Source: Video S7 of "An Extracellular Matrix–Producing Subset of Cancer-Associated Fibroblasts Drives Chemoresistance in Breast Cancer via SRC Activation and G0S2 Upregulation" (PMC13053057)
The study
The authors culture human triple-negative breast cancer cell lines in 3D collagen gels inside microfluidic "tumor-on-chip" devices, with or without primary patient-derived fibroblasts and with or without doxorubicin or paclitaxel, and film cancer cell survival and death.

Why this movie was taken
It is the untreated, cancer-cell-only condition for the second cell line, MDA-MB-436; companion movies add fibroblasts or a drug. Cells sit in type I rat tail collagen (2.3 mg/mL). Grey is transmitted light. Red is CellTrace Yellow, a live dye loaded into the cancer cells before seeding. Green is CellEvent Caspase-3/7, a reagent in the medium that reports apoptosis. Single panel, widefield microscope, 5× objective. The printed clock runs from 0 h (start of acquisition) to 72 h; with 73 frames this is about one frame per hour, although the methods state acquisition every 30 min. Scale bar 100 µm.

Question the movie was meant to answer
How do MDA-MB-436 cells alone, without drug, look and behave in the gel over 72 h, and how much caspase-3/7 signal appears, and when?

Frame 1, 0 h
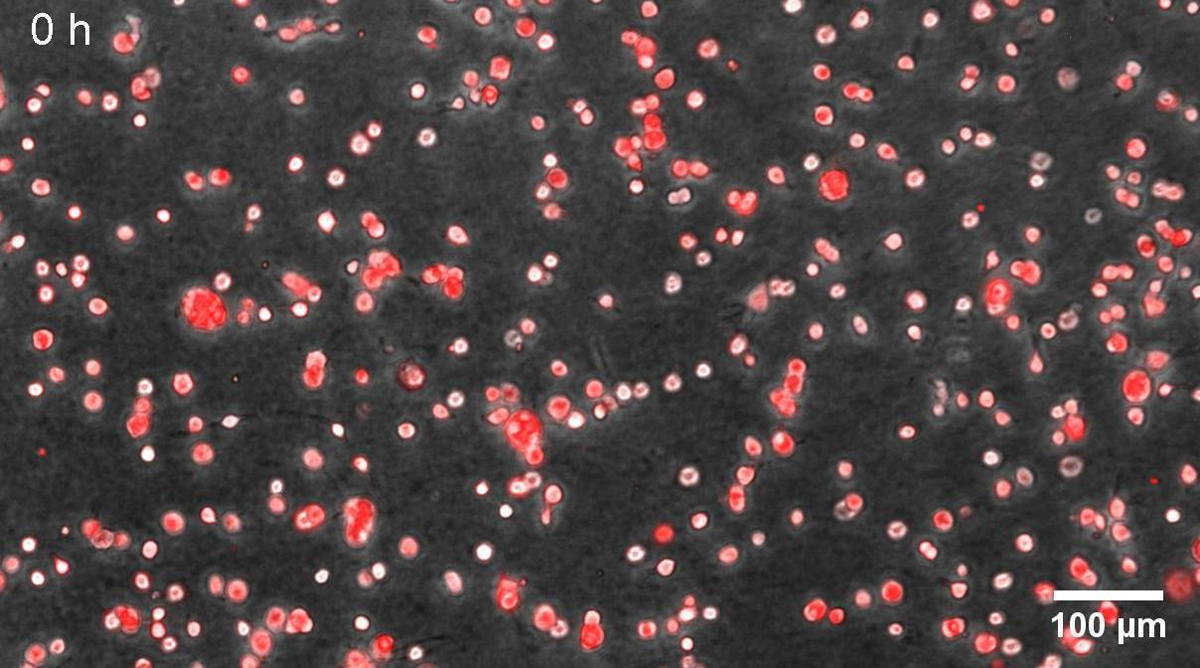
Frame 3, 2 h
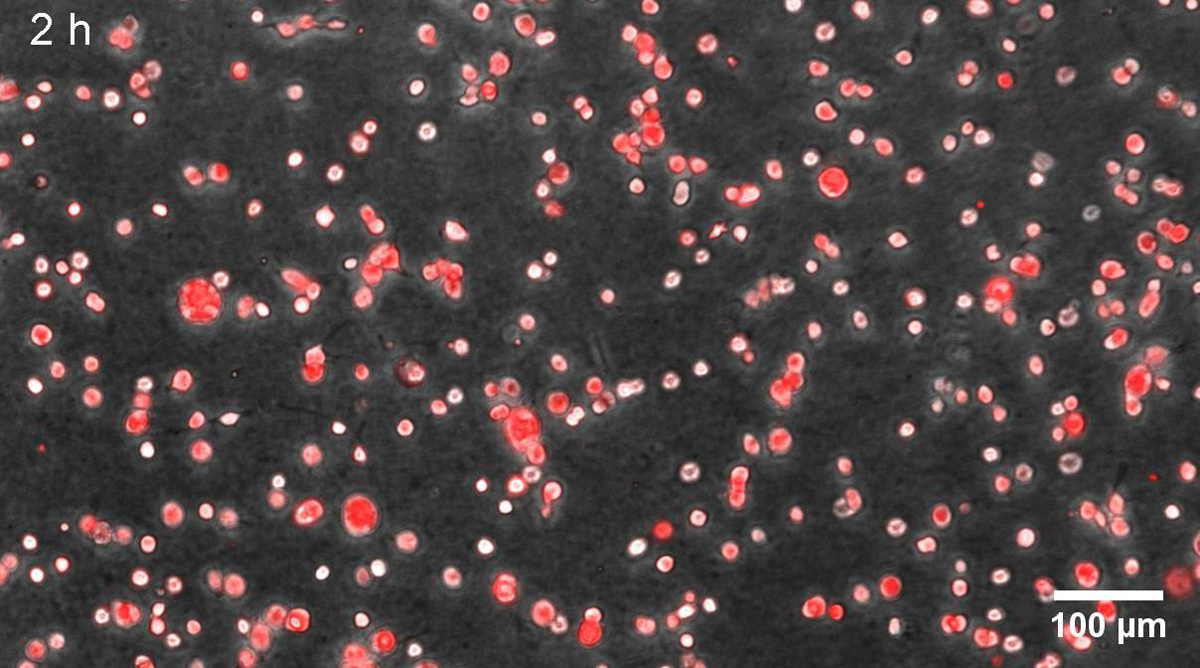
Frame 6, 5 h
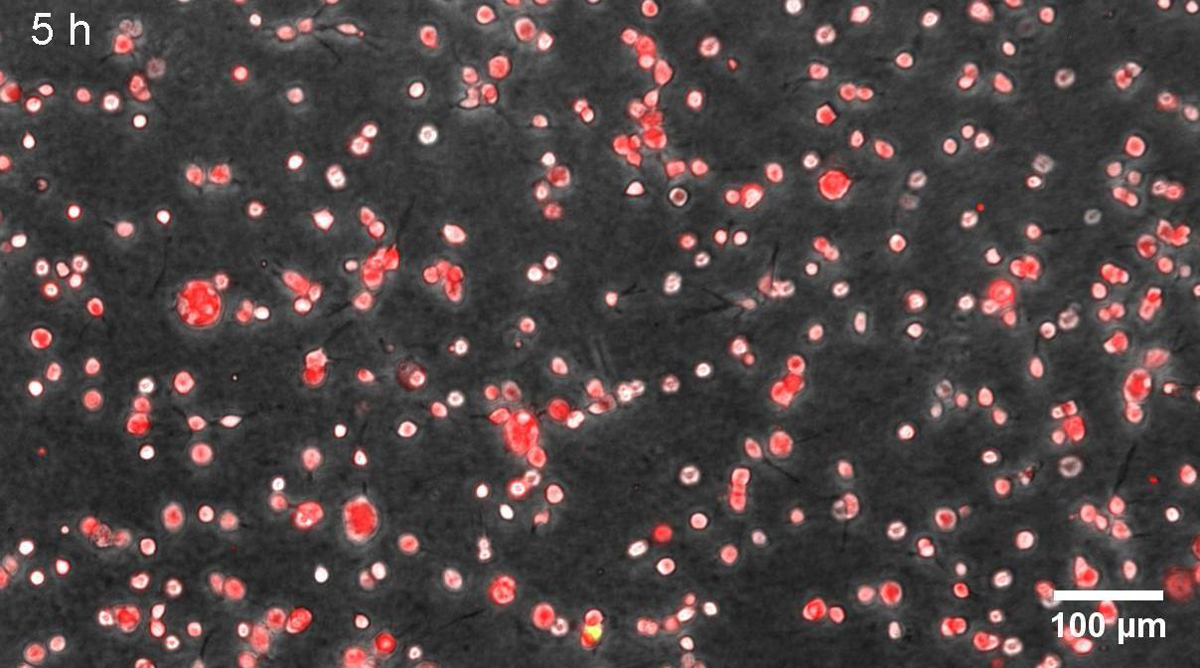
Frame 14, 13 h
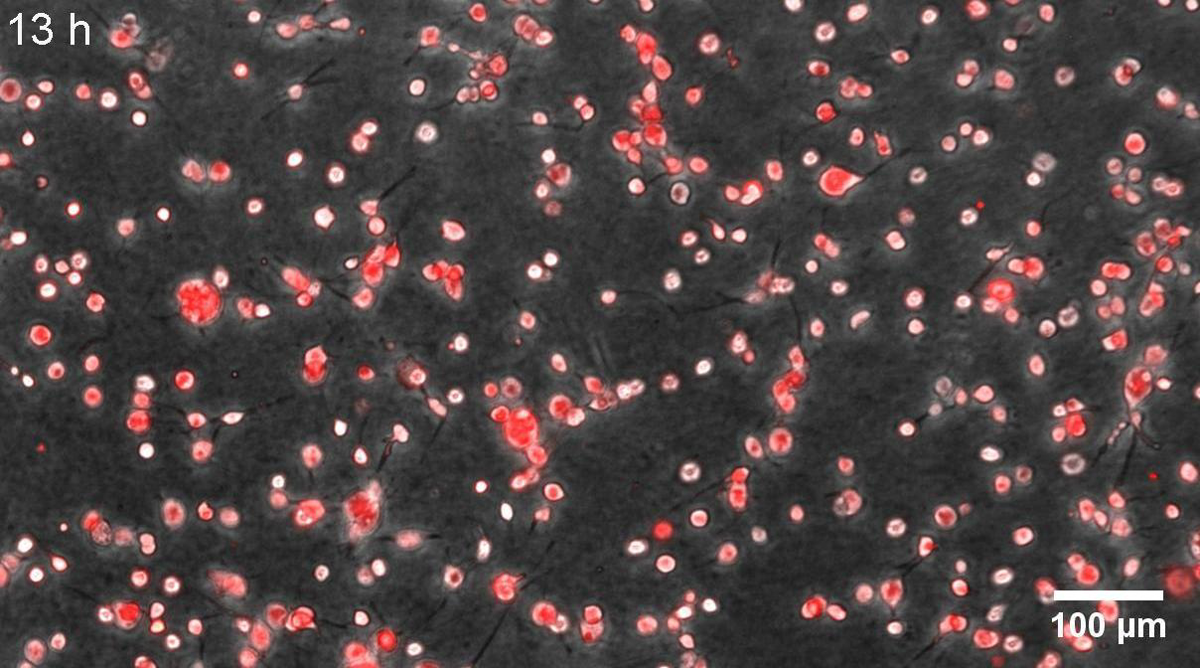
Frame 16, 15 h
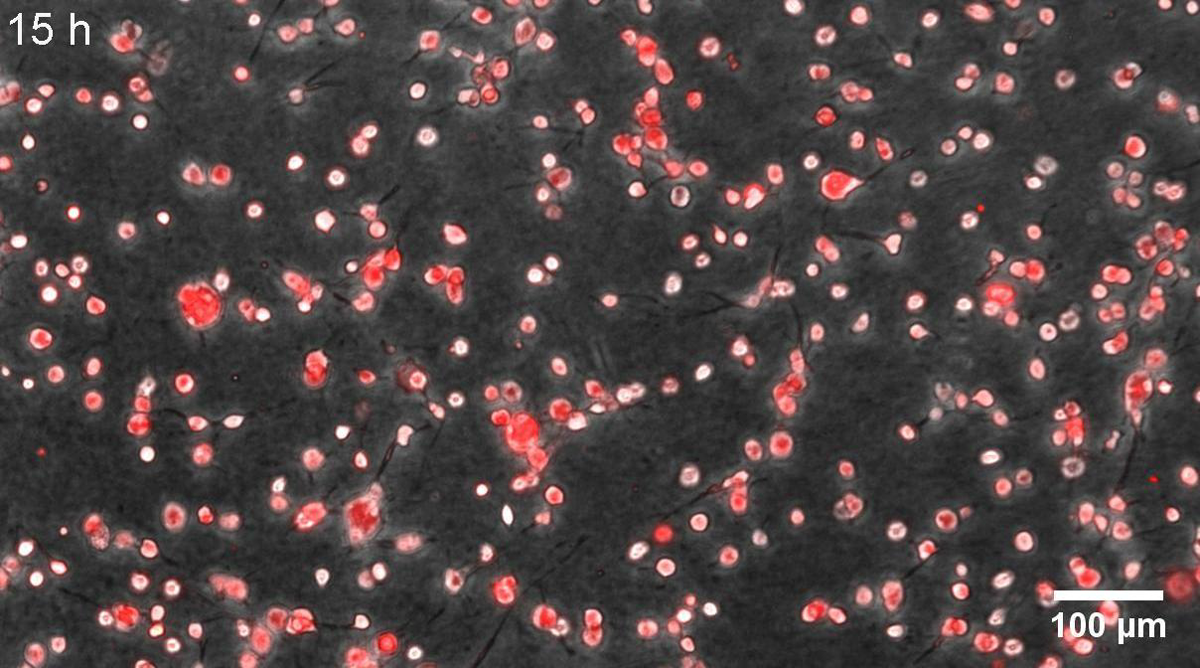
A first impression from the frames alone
Two giants start similarly bright but diverge in CellTrace; the one that keeps its dye later dies. Seen: both giants are strongly labelled at 0 h. The elongated giant dims steadily from about 21 h and is dark by 53 h, when it spreads a broad margin and stays caspase-negative. The bright giant stays much brighter for the same period, compacts by 52 h and becomes caspase-positive from about 54 h. Established: CellTrace binds proteins covalently, so loss without division needs protein turnover, export, leakage or bleaching. Inference: a giant that keeps its old protein may have low turnover or export hours before caspase activation, so dye retention could mark cells bound to die. Thickness and focus could also contribute, and this is only one pair.

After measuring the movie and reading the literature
Bright giant dies; dye retention not shown predictive
In one pair of giant tumour cells the one that looks dye-rich later switches on a death enzyme, but its brightness is clipped by the display for most of the film, and in five films slower dye fading before death did not detectably predict the 112 automatically scored death signals.

The claim needs two tests that cannot be run on rendered 8-bit video: integrated, unclipped dye per cell, and protein turnover. The third, whether retention predicts death, could be approximated and came out against the idea.

Seen, in one pair: two giant MDA-MB-436 cells in untreated collagen culture diverge. The elongated one loses red CellTrace, spreads and stays caspase-negative to 72 h. The other remains intensely red, rounds up in one frame at 52 h, and shows caspase-3/7 signal from about 53-54 h. Rounding just before caspase signal is ordinary (abstract).

The quantitative comparison is weak. At the first frame 47-48% of each core is clipped, so 'similarly bright' means only that both exceed the ceiling. The elongated giant declines from 8-10 h, not 21 h, where a field-wide step cuts total red by 24%. The bright giant stays clipped until 67 h, so its core could lose much dye unseen. Unclipped pixels in and around it fade to about 0.7, against 0.45-0.64 in the elongated giant, 0.62 overall and about 0.90 in a bright object that hardly fades. Some real difference in loss therefore remains, and the per-cell test agrees (99th against 22nd percentile), although few unclipped pixels support the bright cell's value.

Does retention foretell caspase signal? With clipped pixels excluded, fade before death gave AUCs of 0.57, 0.67, 0.49, 0.56 and 0.51 for 5, 6, 19, 58 and 24 automatic events in S7, S8, S9, S11 and S1; 0 of 5 movies was significant. Of the top-decile simple retainers 12 of 119 later scored positive, against 105 of 1044 others: 10% each. Several persistently bright or slowly fading S7 cells never scored.

Against this reading: simple retention was higher before death in S7 and S1, and after brightness adjustment in S7 and S9. A shared decay under a ceiling can produce such signals (simulation), but with 5-6 events in the two untreated or co-cultured MDA-MB-436 movies a modest effect cannot be excluded. Two other bright S7 cells also scored late.

Initial dye level was higher in later positives in 5 of 5 movies in one analysis and 3 of 5 in another. Size, thickness, clustering and focus were not separated, so I make no biological claim.

The paper uses the dye only as a label in what I searched and viewed. The nearest opened paper links dye retention in breast cancer lines to drug survival, the opposite direction. Verdict: a real pair, exaggerated by clipping; its proposed meaning is unsupported and its cause untested.

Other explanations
1. Low turnover or export in a doomed cell (about 5%). FOR: B fades more slowly than E; simple retention signals in S7, S1 and adjusted S9. AGAINST: unclipped fade is non-predictive in 5 of 5 movies; top-decile retention 12/119 versus 105/1044. Turnover was never measured.
2. Dye level, not retention, goes with later caspase scoring (about 25% that it is biology; can coexist with the best explanation). FOR: early-brightness AUC 0.79, 0.77, 0.75, 0.65, 0.64, p<0.03 in 5 of 5. AGAINST: in the other cell set the level is significant in only 3 of 5 (S8 p=0.44, S9 p=0.22), and S7 top decile at f48 gives 2/28 versus 4/243, S8 0/27 versus 7/240. Size, thickness, clustering and focus are not separated. PMC6446909 saw no CellTrace Yellow toxicity up to 40 uM in B cells.
3. Spreading and thinning alone darkened E. FOR: E widens. AGAINST: integrated red falls about 103k (f25) to 49k (f53), though the display black level and ROI edge exaggerate this.
4. Bleaching or lamp drift alone. AGAINST: a bright object keeps about 0.90 while E keeps about half. The f21-22 step does affect E's apparent timing.
5. Compaction brightened B. Covers only the last 1-2 h before green (f52-53).

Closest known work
Nearest opened: PMC6267670 (passages): DiD-retaining MCF-7 and MDA-MB-231 cells are slow-cycling and chemoresistant. Same: breast cancer dye retention linked to fate. Differs: lipophilic dye, drug, and retention goes with survival, the opposite direction. PMC6446909 (passages): same dye in lymphocytes, brightness, division dilution, no toxicity to 40 uM; no single-cell retention-death link. PMC4332201 (passages): hepatocytes accumulating more fluorescent bile acid show 12-18% higher toxicity; level and death, but by transport. Not opened, abstracts only: PMC3901126 (apoptotic volume decrease independent of caspase-3), PMC10739852 and PMC10380821 (giant cancer cells). Left as new: only the idea that CellTrace retention foretells apoptosis, which I did not find in print and which these movies do not support.

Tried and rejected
- Low-threshold caspase map: compression chroma noise; threshold raised.
- Raw retention to 35 h: significant in S7 and S1, adjusted in S7 and S9, but biased by clipping. The subset unclipped at start had too few events (S11 only: AUC 0.61, p=0.40).
- Brightness 3 frames before caspase: medians at the 66th-86th percentile in five movies, but mixes size, clustering and compaction.
- Red level at f48 versus later caspase: rank test significant in S7 (p=0.0004), S9 (0.017), S11 (0.0002), S1 (0.002), not S8 (0.29). Top-decile counts: S7 2/28 vs 4/243, S8 0/27 vs 7/240, S9 4/27 vs 22/236, S11 13/26 vs 59/229 (p=0.019), S1 5/32 vs 13/283 (p=0.026). This tests level, not retention.
- Halo around B: suggests 30-45% loss from f22-25 to f52; limited by neighbours and the global step.
- Events were not hand-validated, especially in S9 and S11 where green background rises; tracks can swap in clusters.

